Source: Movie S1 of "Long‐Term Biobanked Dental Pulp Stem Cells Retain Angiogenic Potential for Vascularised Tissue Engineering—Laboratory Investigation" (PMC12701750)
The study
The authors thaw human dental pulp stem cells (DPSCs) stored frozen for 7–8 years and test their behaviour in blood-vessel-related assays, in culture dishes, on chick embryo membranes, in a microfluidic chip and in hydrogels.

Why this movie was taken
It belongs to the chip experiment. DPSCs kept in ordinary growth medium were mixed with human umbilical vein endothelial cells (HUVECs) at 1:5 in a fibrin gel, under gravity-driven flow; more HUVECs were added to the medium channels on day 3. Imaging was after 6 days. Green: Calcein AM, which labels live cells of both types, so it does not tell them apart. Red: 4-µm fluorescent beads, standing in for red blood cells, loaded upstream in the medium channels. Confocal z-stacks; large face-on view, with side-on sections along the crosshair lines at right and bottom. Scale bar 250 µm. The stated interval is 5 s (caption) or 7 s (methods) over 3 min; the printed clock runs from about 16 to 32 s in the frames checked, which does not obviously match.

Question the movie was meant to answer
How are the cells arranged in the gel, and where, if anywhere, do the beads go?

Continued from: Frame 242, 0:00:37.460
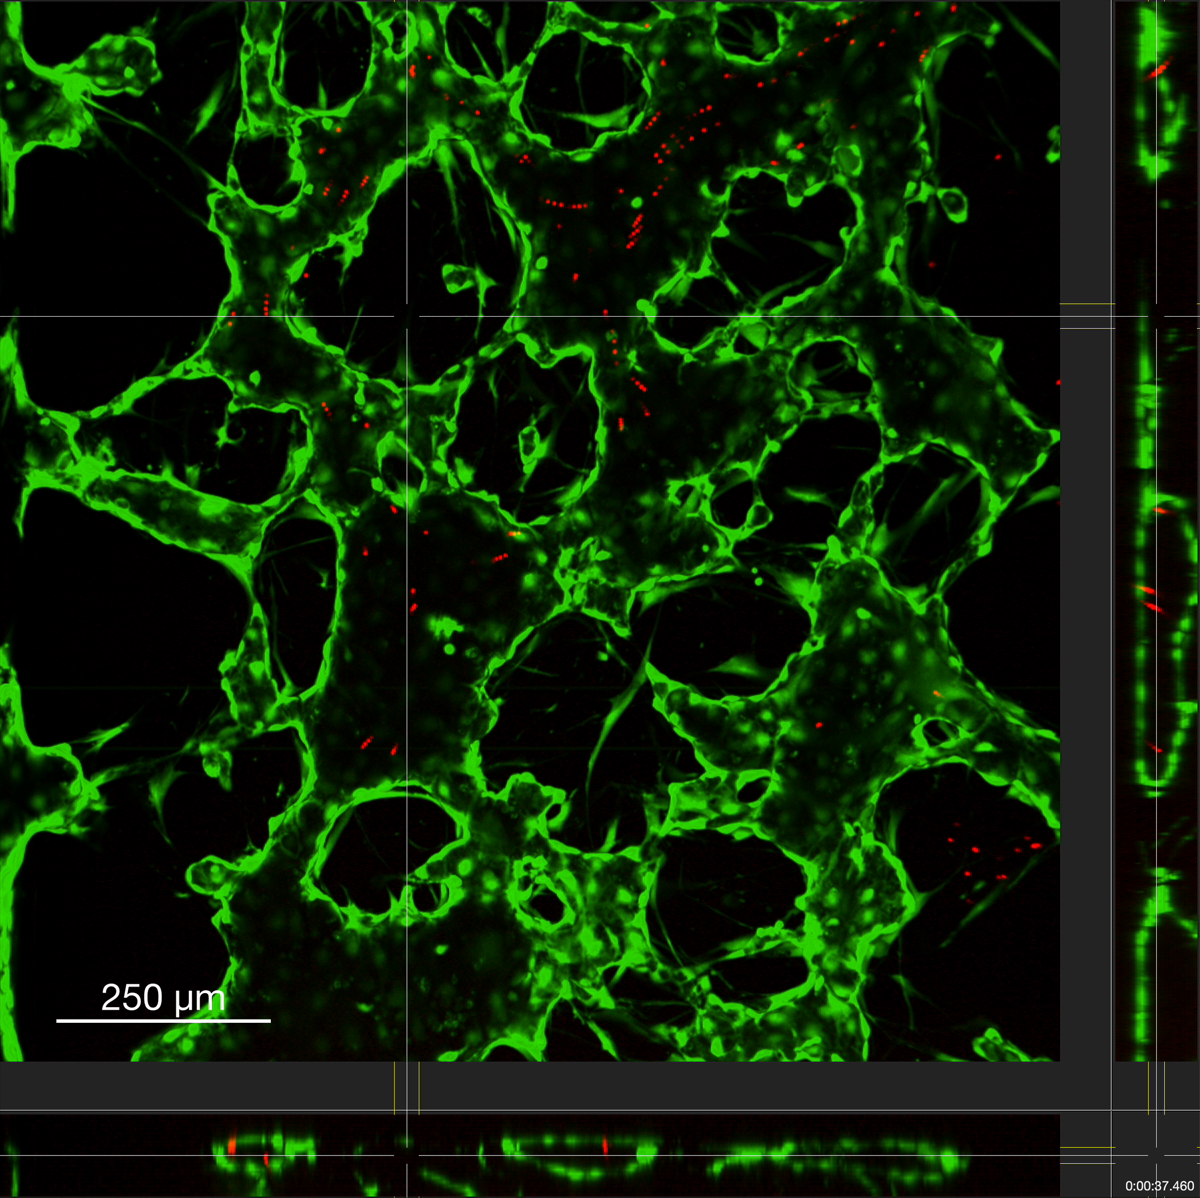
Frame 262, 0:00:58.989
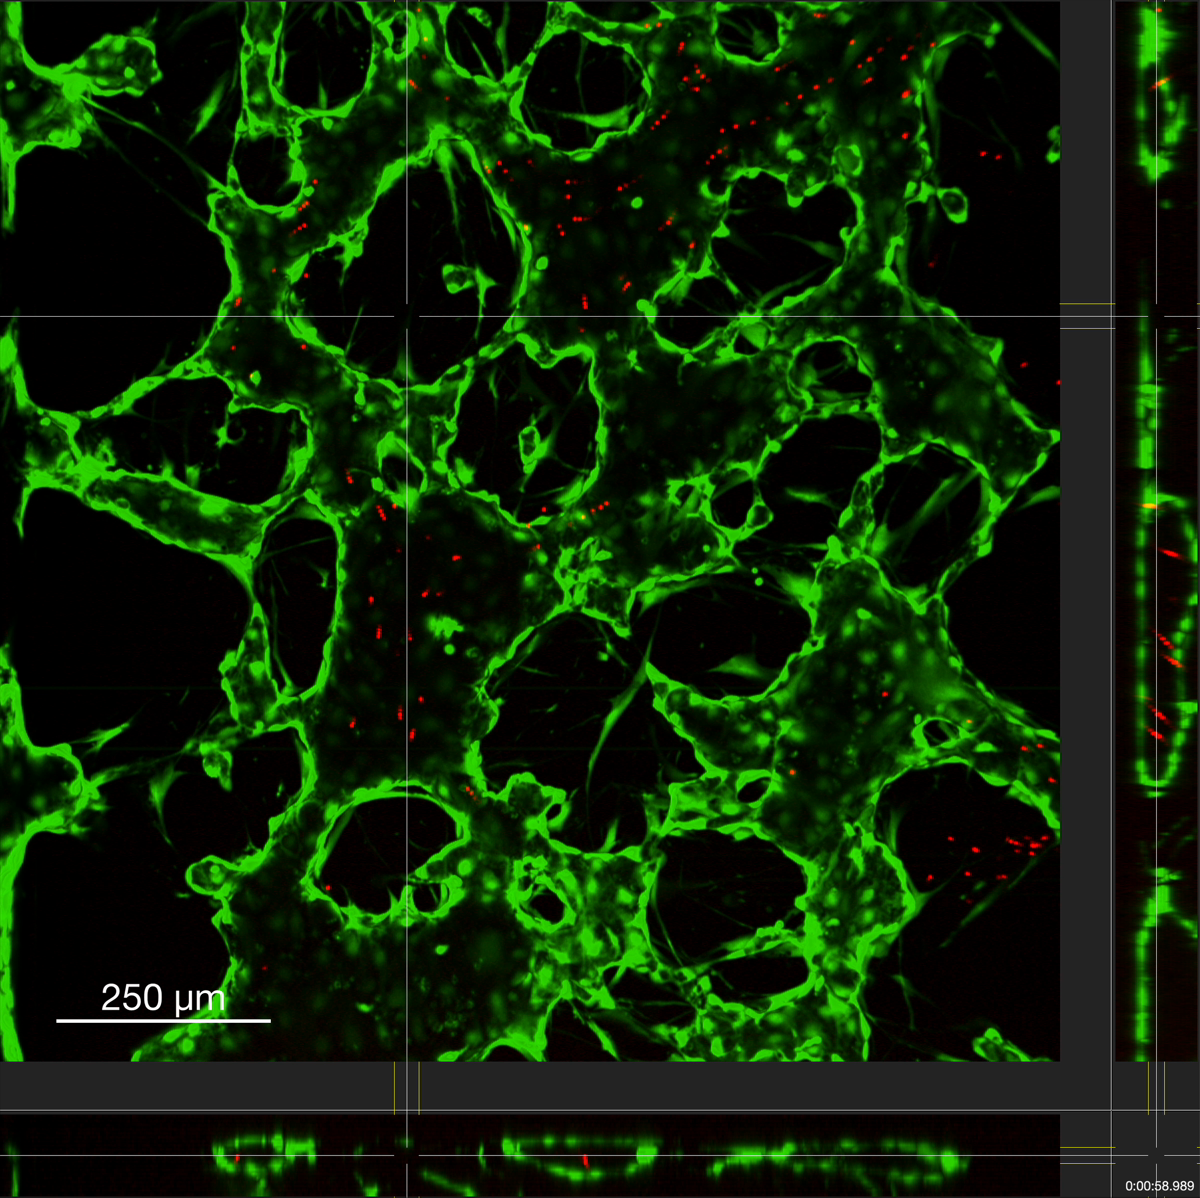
Perfusion has now reached the lowest lumens, giving a continuous route from the upper-right feeder through the network. A leading bead that lay just above the lower gel island at 37 s probably slipped through the narrow passage on its left at about 30 µm/s, lay in the lowest left lumen by about 48 s, and then slowed to about 3–5 µm/s, as expected where the lumen widens again. Another bead overlaps the island's left wall, and a pair enters the passage on its right.

Two beads in the left branch can probably be followed through three stacks, from about 15–17 to 17–20 µm/s as they pass into the broad vessel's neck, where narrowing would speed flow. The passage right of the middle island is briefly almost empty, so supply there is pulsed. In the broad lower-right vessel, a bead arriving from the right edge drops from about 12 to 6 µm/s, and one farther along makes about 3 µm/s.

The lower-right space keeps its core but gains short dotted rows at its outer edge, so entry and retention both continue. This repeats my first 59 s view.

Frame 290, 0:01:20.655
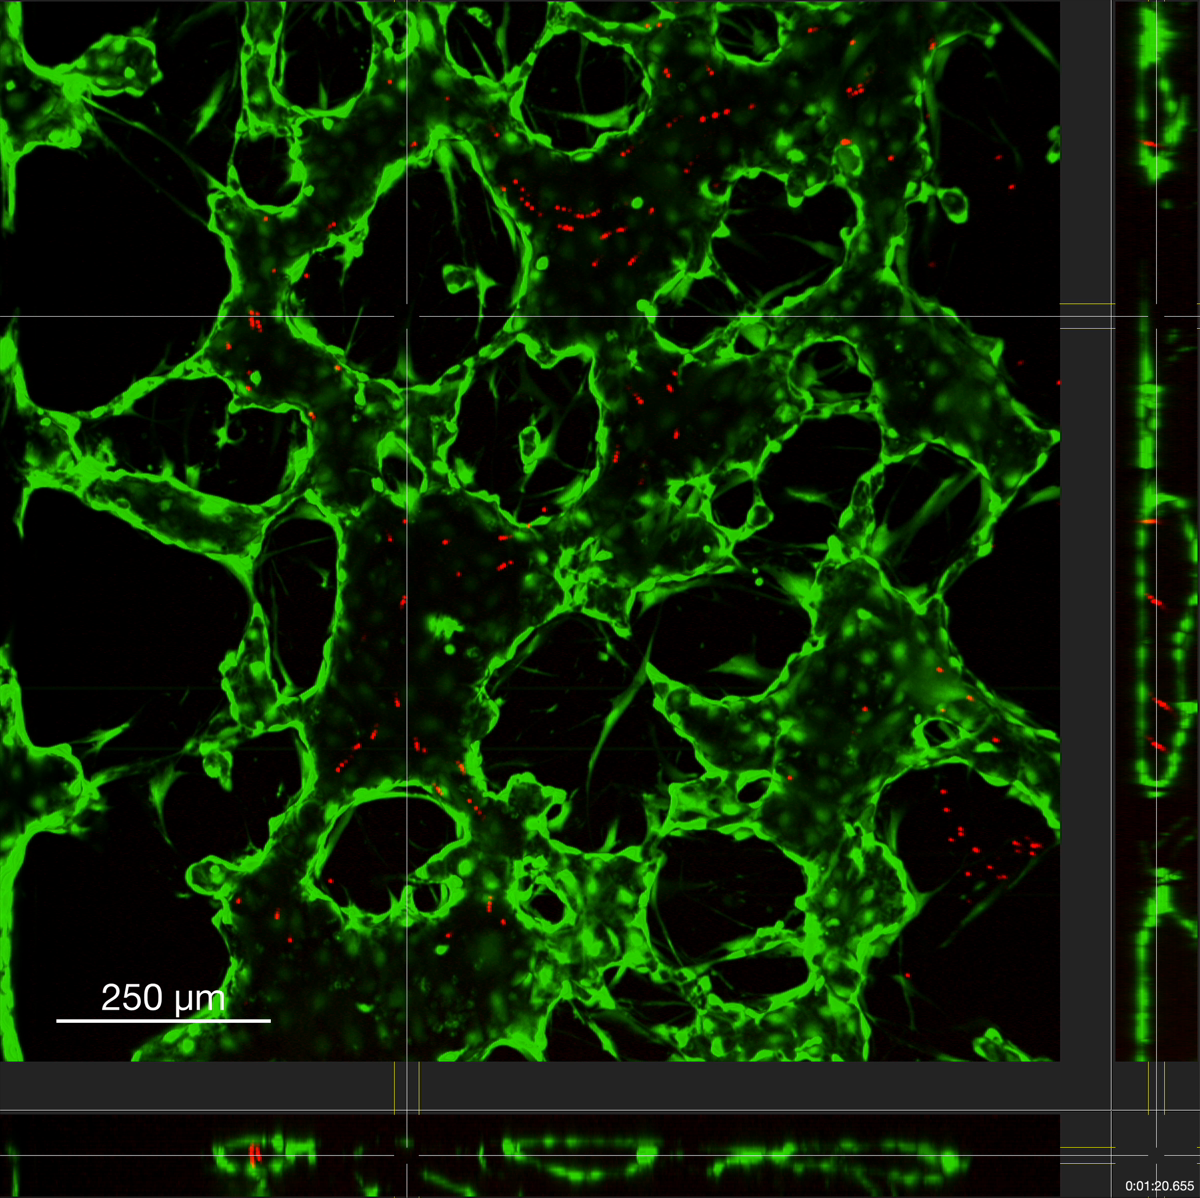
The network is dividing its stream smoothly at the first fork and filling the lowest lumens from both sides. In the wide upper vessel, dotted rows now bend around the large upper gel island toward the left branch, while other beads continue toward the passage right of the middle island, so these rows probably trace local streamlines. A bead group in the left branch can probably be followed through three stacks at about 20–24 µm/s; my earlier 12–18 µm/s there was therefore not its upper limit. Likely matches in the right-hand passage make only 11–12 µm/s, as expected if bead depth or branch resistance differs.

Beads now approach the lower island on both sides, and several lie beyond it. Two in the left branch have not moved since 59 s while others passed them, suggesting attachment to endothelium.

The lower-right space keeps part of its core but gains beads just beneath the vessel above. These came in from the right edge of the view, slowed and stopped, so inflow by leak or unlabelled lumen probably comes from that side rather than straight through the vessel wall above.

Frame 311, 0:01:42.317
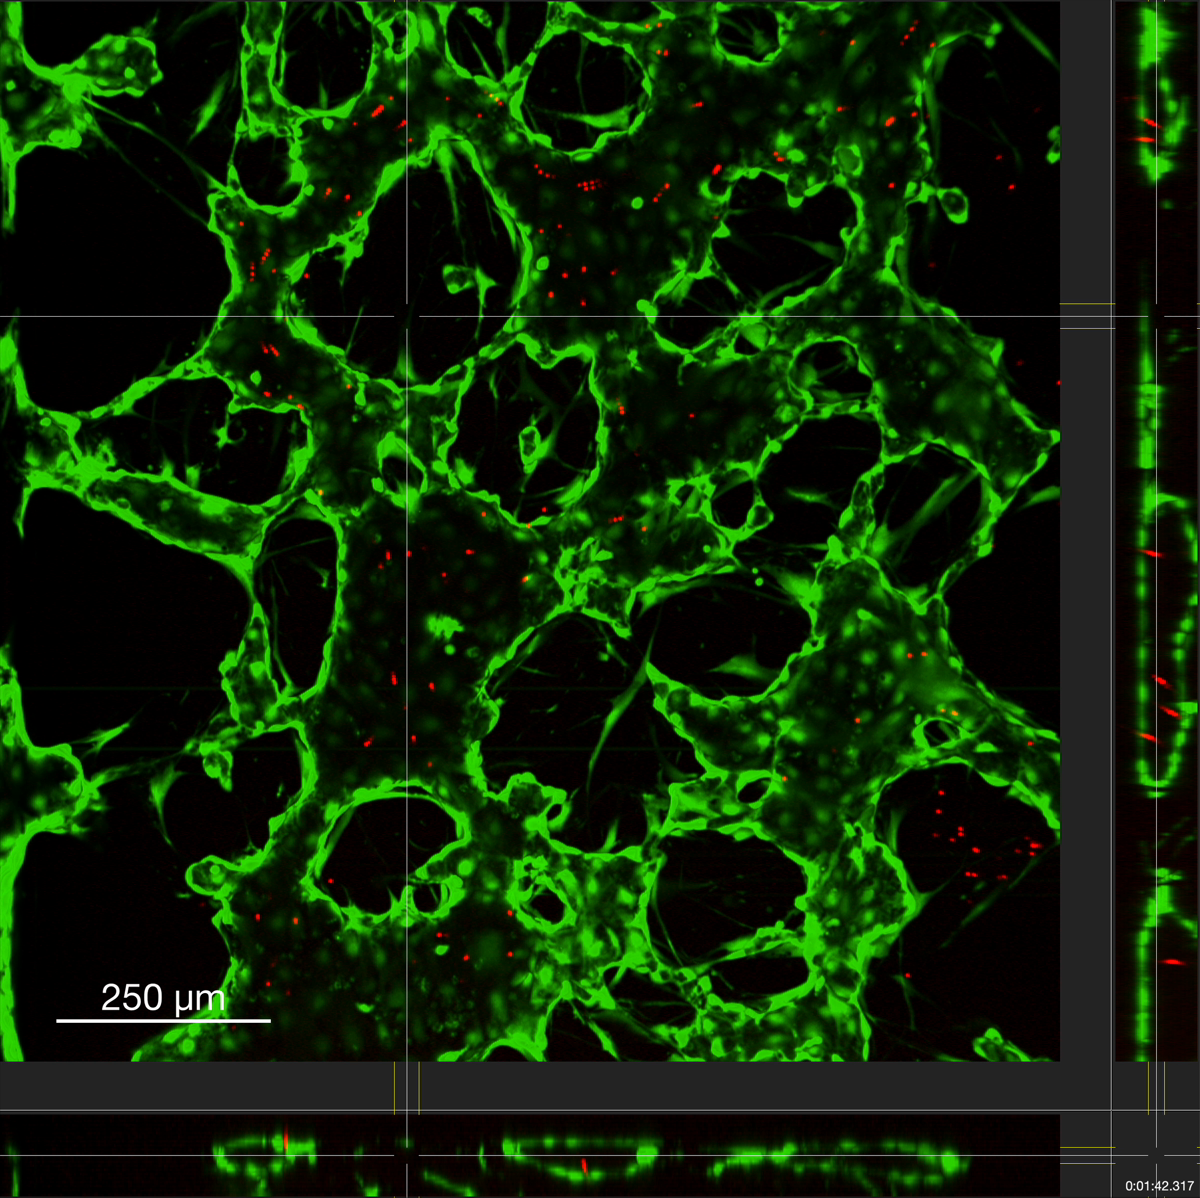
The left branch now works as a steady supply line, carrying successive bead groups down the same path. A compact group can probably be followed through three stacks at about 20–21 µm/s, and another takes its place behind it. The group ahead moves from about 15 to 20 µm/s through the neck; a likely match then slows to roughly 9 µm/s on entering the broad central-left vessel, as expected where a lumen widens. Others farther down make about 14–19 µm/s, so depth within the vessel matters too.

The lowest lumens hold more beads, several well beyond the lower island, so distal perfusion is still building. A few beads hold their places on the lower island's left wall, beneath the middle island and in the left branch, probably attached to endothelium.

My roughly 3 µm/s for the lower-right vessel does not apply throughout: one likely match there averages under 1 µm/s. The neighbouring bead cluster is nearly unchanged, so retention dominates over inflow here.

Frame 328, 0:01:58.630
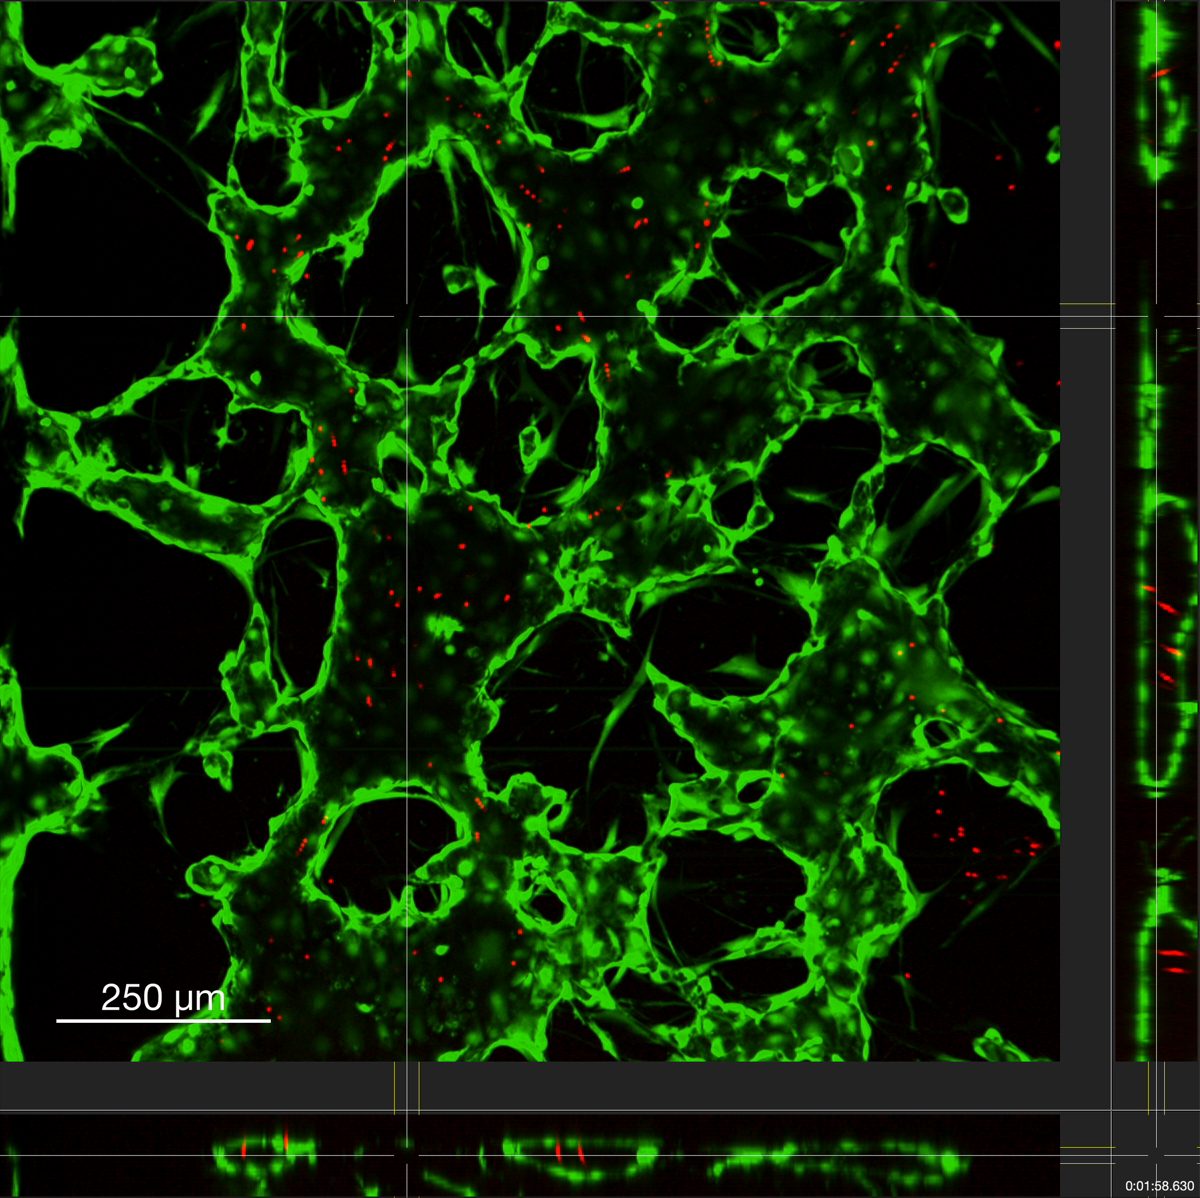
The network now passes beads through its lower fork, and over these 16 s throughput outweighs accumulation in the lowest lumens. Beads that had gathered just above the lower gel island now appear in the passages on both sides of it, some in dotted rows, consistent with faster flow where the lumen narrows. Beyond the island, bead positions have changed and numbers have dipped slightly, so arrivals are for now no more than balancing departures.

In the left branch, a pair can probably be followed through four stacks at about 12–18 µm/s into the neck. Beads approaching the middle island's upper edge make only about 4–6 µm/s, probably in slow fluid where the stream divides against the wall. One then seems to enter the right-hand passage at roughly 12 µm/s. The horizontal section cuts beads inside both feeding lumens, so both routes still carry them.

Beads beneath the middle island and on the lower island's left wall stay put, as does the lower-right cluster.

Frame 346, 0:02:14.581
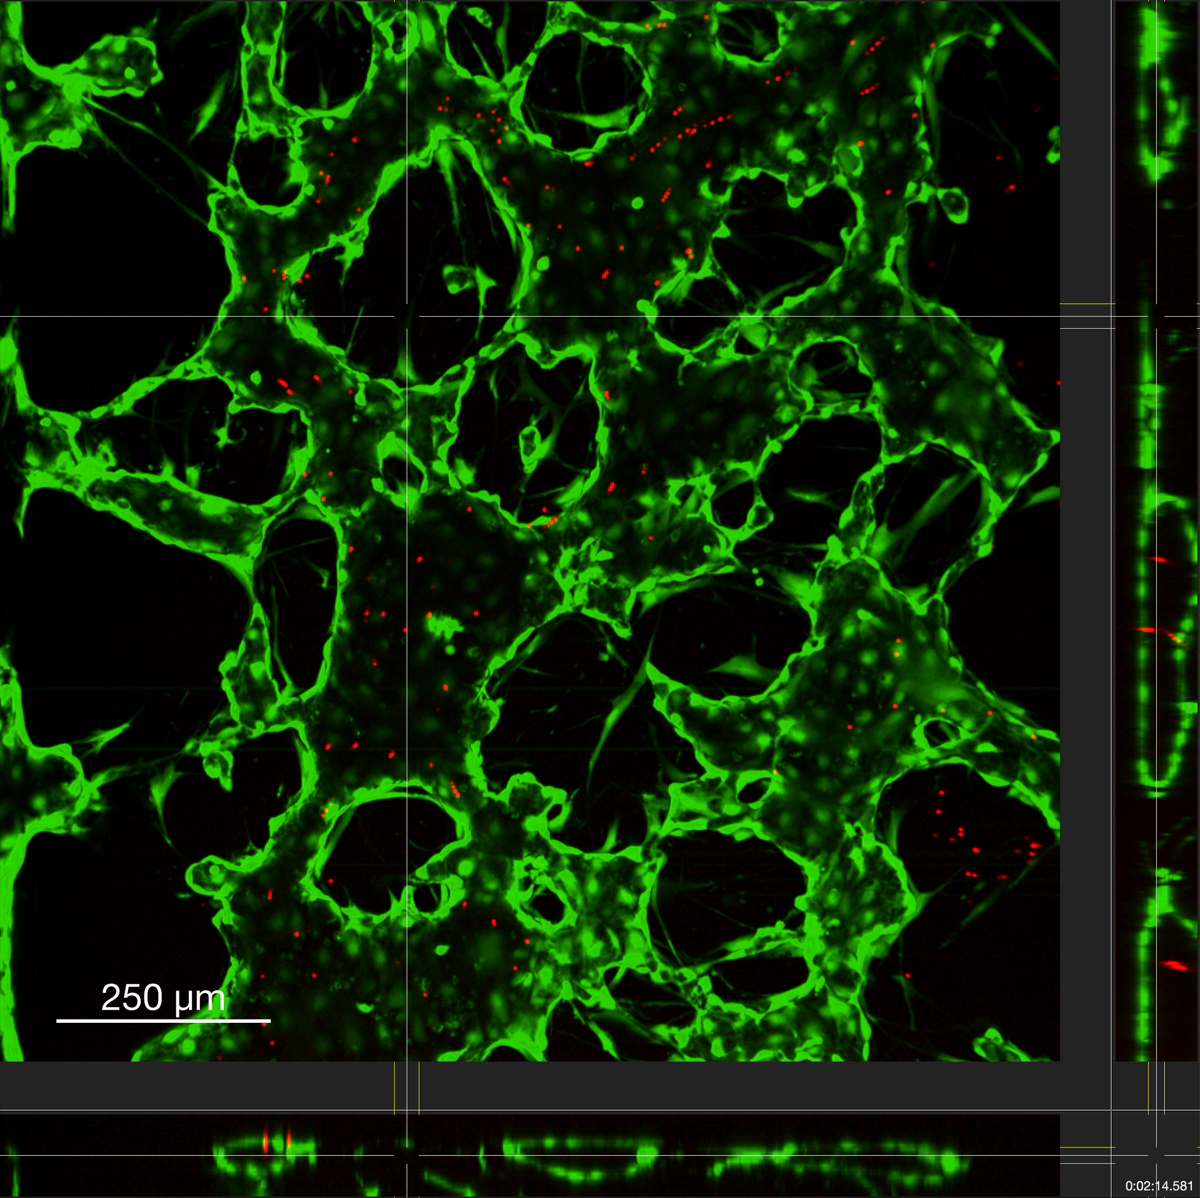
The network keeps perfusing along fixed conduits, and speed varies with local lumen geometry as well as between branches. In the left branch, a bead pair can tentatively be followed through four stacks, slowing from about 15 to 8–9 µm/s as it leaves the narrow segment and enters the broader one below, as expected when the same flow crosses a larger section. My steady 20 µm/s there was therefore only a local or brief value. In the passage right of the middle island, likely matches descend at about 8–10 µm/s.

Beads along that island's lower wall seem to creep toward those already held there, at roughly 3 µm/s, so slow near-wall flow probably brings them into contact with endothelium. The lowest lumens have changed bead positions without obvious plugging. The broad lower-right vessel remains nearly stagnant, and the neighbouring cluster is unchanged.

This repeats my first 2:14 view, so it is not independent confirmation.

